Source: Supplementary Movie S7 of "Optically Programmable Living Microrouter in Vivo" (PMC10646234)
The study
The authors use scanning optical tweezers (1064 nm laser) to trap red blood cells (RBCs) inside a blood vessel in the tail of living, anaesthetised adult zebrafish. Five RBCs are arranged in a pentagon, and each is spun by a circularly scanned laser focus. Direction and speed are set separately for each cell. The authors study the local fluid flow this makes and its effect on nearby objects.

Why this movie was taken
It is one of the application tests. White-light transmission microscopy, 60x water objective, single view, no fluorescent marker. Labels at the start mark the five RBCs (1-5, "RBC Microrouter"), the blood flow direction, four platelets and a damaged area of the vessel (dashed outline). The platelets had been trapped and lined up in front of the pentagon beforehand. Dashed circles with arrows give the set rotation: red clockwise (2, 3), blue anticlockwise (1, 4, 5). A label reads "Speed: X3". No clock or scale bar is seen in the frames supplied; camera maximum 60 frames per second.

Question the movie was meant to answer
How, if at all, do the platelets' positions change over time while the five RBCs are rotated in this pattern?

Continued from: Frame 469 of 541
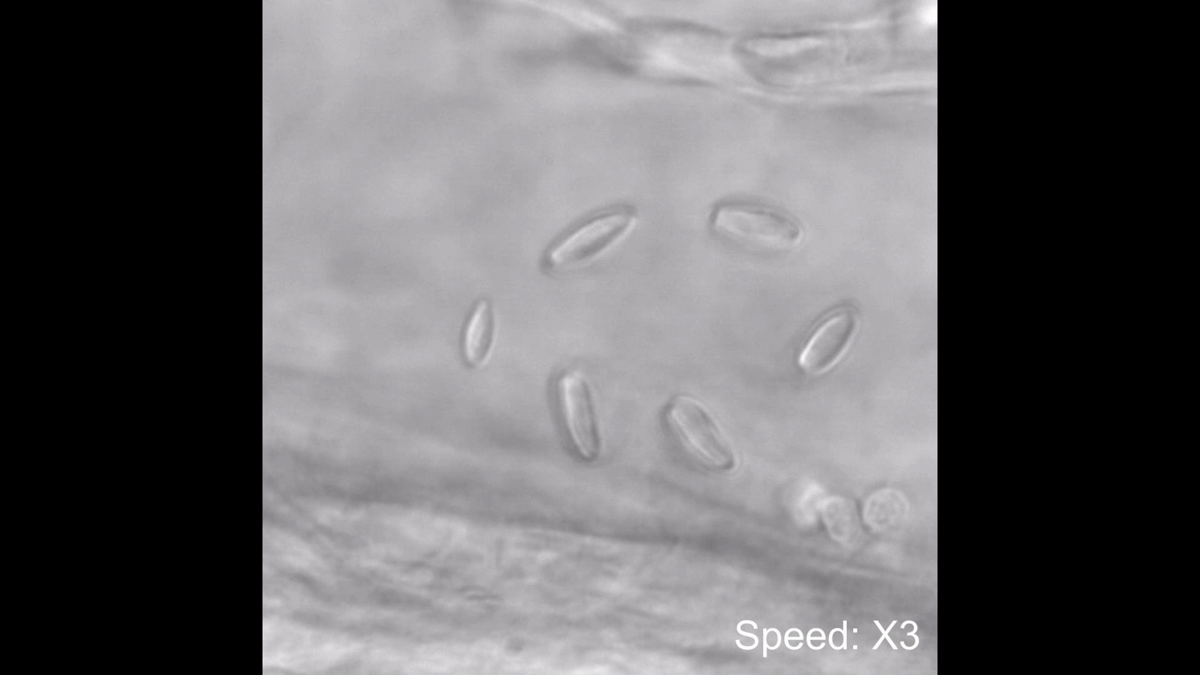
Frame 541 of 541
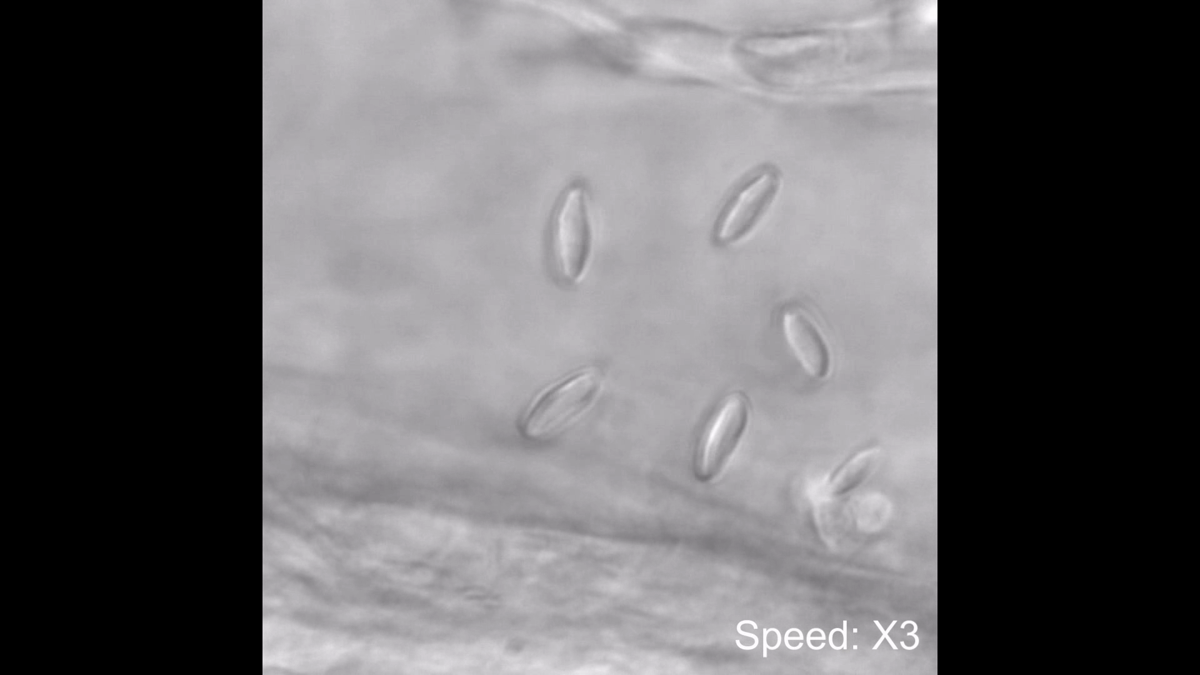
The router has delivered the last platelet. All four now sit at the injury, and the queue and pentagon are empty. The fourth platelet passes the 1–2 gap near frame 481, close against the cell tips, crosses the ring and leaves through the 3–4 gap at about frame 515. It enters as a narrow spindle, becomes broad, rounded and very faint inside the ring, and emerges as a spindle again. The cell has probably tilted and changed depth, which supports reading the round and spindle-shaped platelets as views of one flattened cell type.

The newcomer is not yet fixed. It touches the group at about frame 529, leans over by roughly 30° in all, then rocks back by about 10–15° with its inner end staying against the group. That suggests a loose contact turned by residual plasma shear, though a weak trap could also let it swing.

The residents also change. The third platelet moves in by about a fifth of its diameter around frames 500–506, closing the earlier gap before the fourth arrives, so the fourth did not push it. The second platelet's tapered end lengthens toward the wall. Fish thrombocytes in aggregates can extend filopodia (PMC3388482), so adhesion and shape change are possible, but tilt, overlap in depth or trap release could look similar. No clot sealing the wound can be recognised.

The five red cells keep their set directions to the end. One-by-one delivery along the predicted route supports steering by rotor-driven flow. Without a rotors-off comparison, the shares of ambient flow and traps remain unknown.

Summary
Five light-driven red cells act as viscous paddles inside the vessel. Each cell's centre circles while its long axis points outward, dragging plasma with it. Cells 1 and 2 counter-rotate so that their facing sides sweep inward; the facing sides of cells 3 and 4 sweep outward toward the injury. All five turn in step, once about every 8.6 frames, to the end.

The labelled image is paused until about frame 100, and rotation is visible at frame 101. The first platelet enters the 1–2 gap by frame 109, leaves through the 3–4 gap near 144 and rests at the injury by 170. The second leaves the queue at 213 and reaches the first at about 280; the third leaves at 315 and settles by 418; the fourth leaves at about 446 and touches the group at 529. Each journey takes roughly 7–12 rotor turns.

Waiting platelets stay near their places and then depart singly and suddenly, so release from their traps probably sets the timing. No clock is shown, so real durations remain unknown.

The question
The platelets move one at a time from the queue, through the 1–2 gap, across the pentagon, out through the 3–4 gap and to the damaged wall. The movie answers this clearly: all four can be followed along the same route, and none uses another gap. At the wall they gather into a group, and later arrivals shift or reshape earlier ones.

The cause is answered partly. Pulses matched to the paddle strokes, and the fourth platelet's acceleration toward the gap, support rotor-driven flow. In another movie of this study (S3), five cells that all turn the same way take a target in and later let it out by a different gap, which also favours steering. Here there is no rotors-off or reversed-rotation control, so ambient flow and traps may contribute.

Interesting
First, platelets in the gaps advance on the paddles' near strokes and stall on the return strokes, with at most a slight backward slip. The pulses remain when movement is compared with rotor angle, which matters because the frames are unevenly spaced. Off-centre sweeping may therefore give pulsed net transport. I am fairly confident of the pulses, less of the cause. Tracer beads, with centred versus off-centre rotation and the blood flow paused, would test it.

Second, all four platelets fade inside the ring. The three round ones turn dark near the exit, the spindle-shaped one broadens and almost vanishes, and all four brighten again outside. A repeated change in depth, perhaps through vertical flow around the rotors, is the simplest reading; tilt could also contribute. My confidence is moderate. Three-dimensional tracking would decide.

Third, delivered platelets are not inert. The first is shifted by about a third of its diameter as the second wedges in, the second develops a tapered end toward the wall after about frame 414, the third moves closer near 500–506, and the last rocks near the end. This suggests loose contact, perhaps with early shape change, but traps, tilt or overlap in depth could mimic it. My confidence is low. Switching off all lasers, with labelled thrombocytes, a calcium or integrin-activation reporter and an undamaged wall as control, would test adhesion and activation.

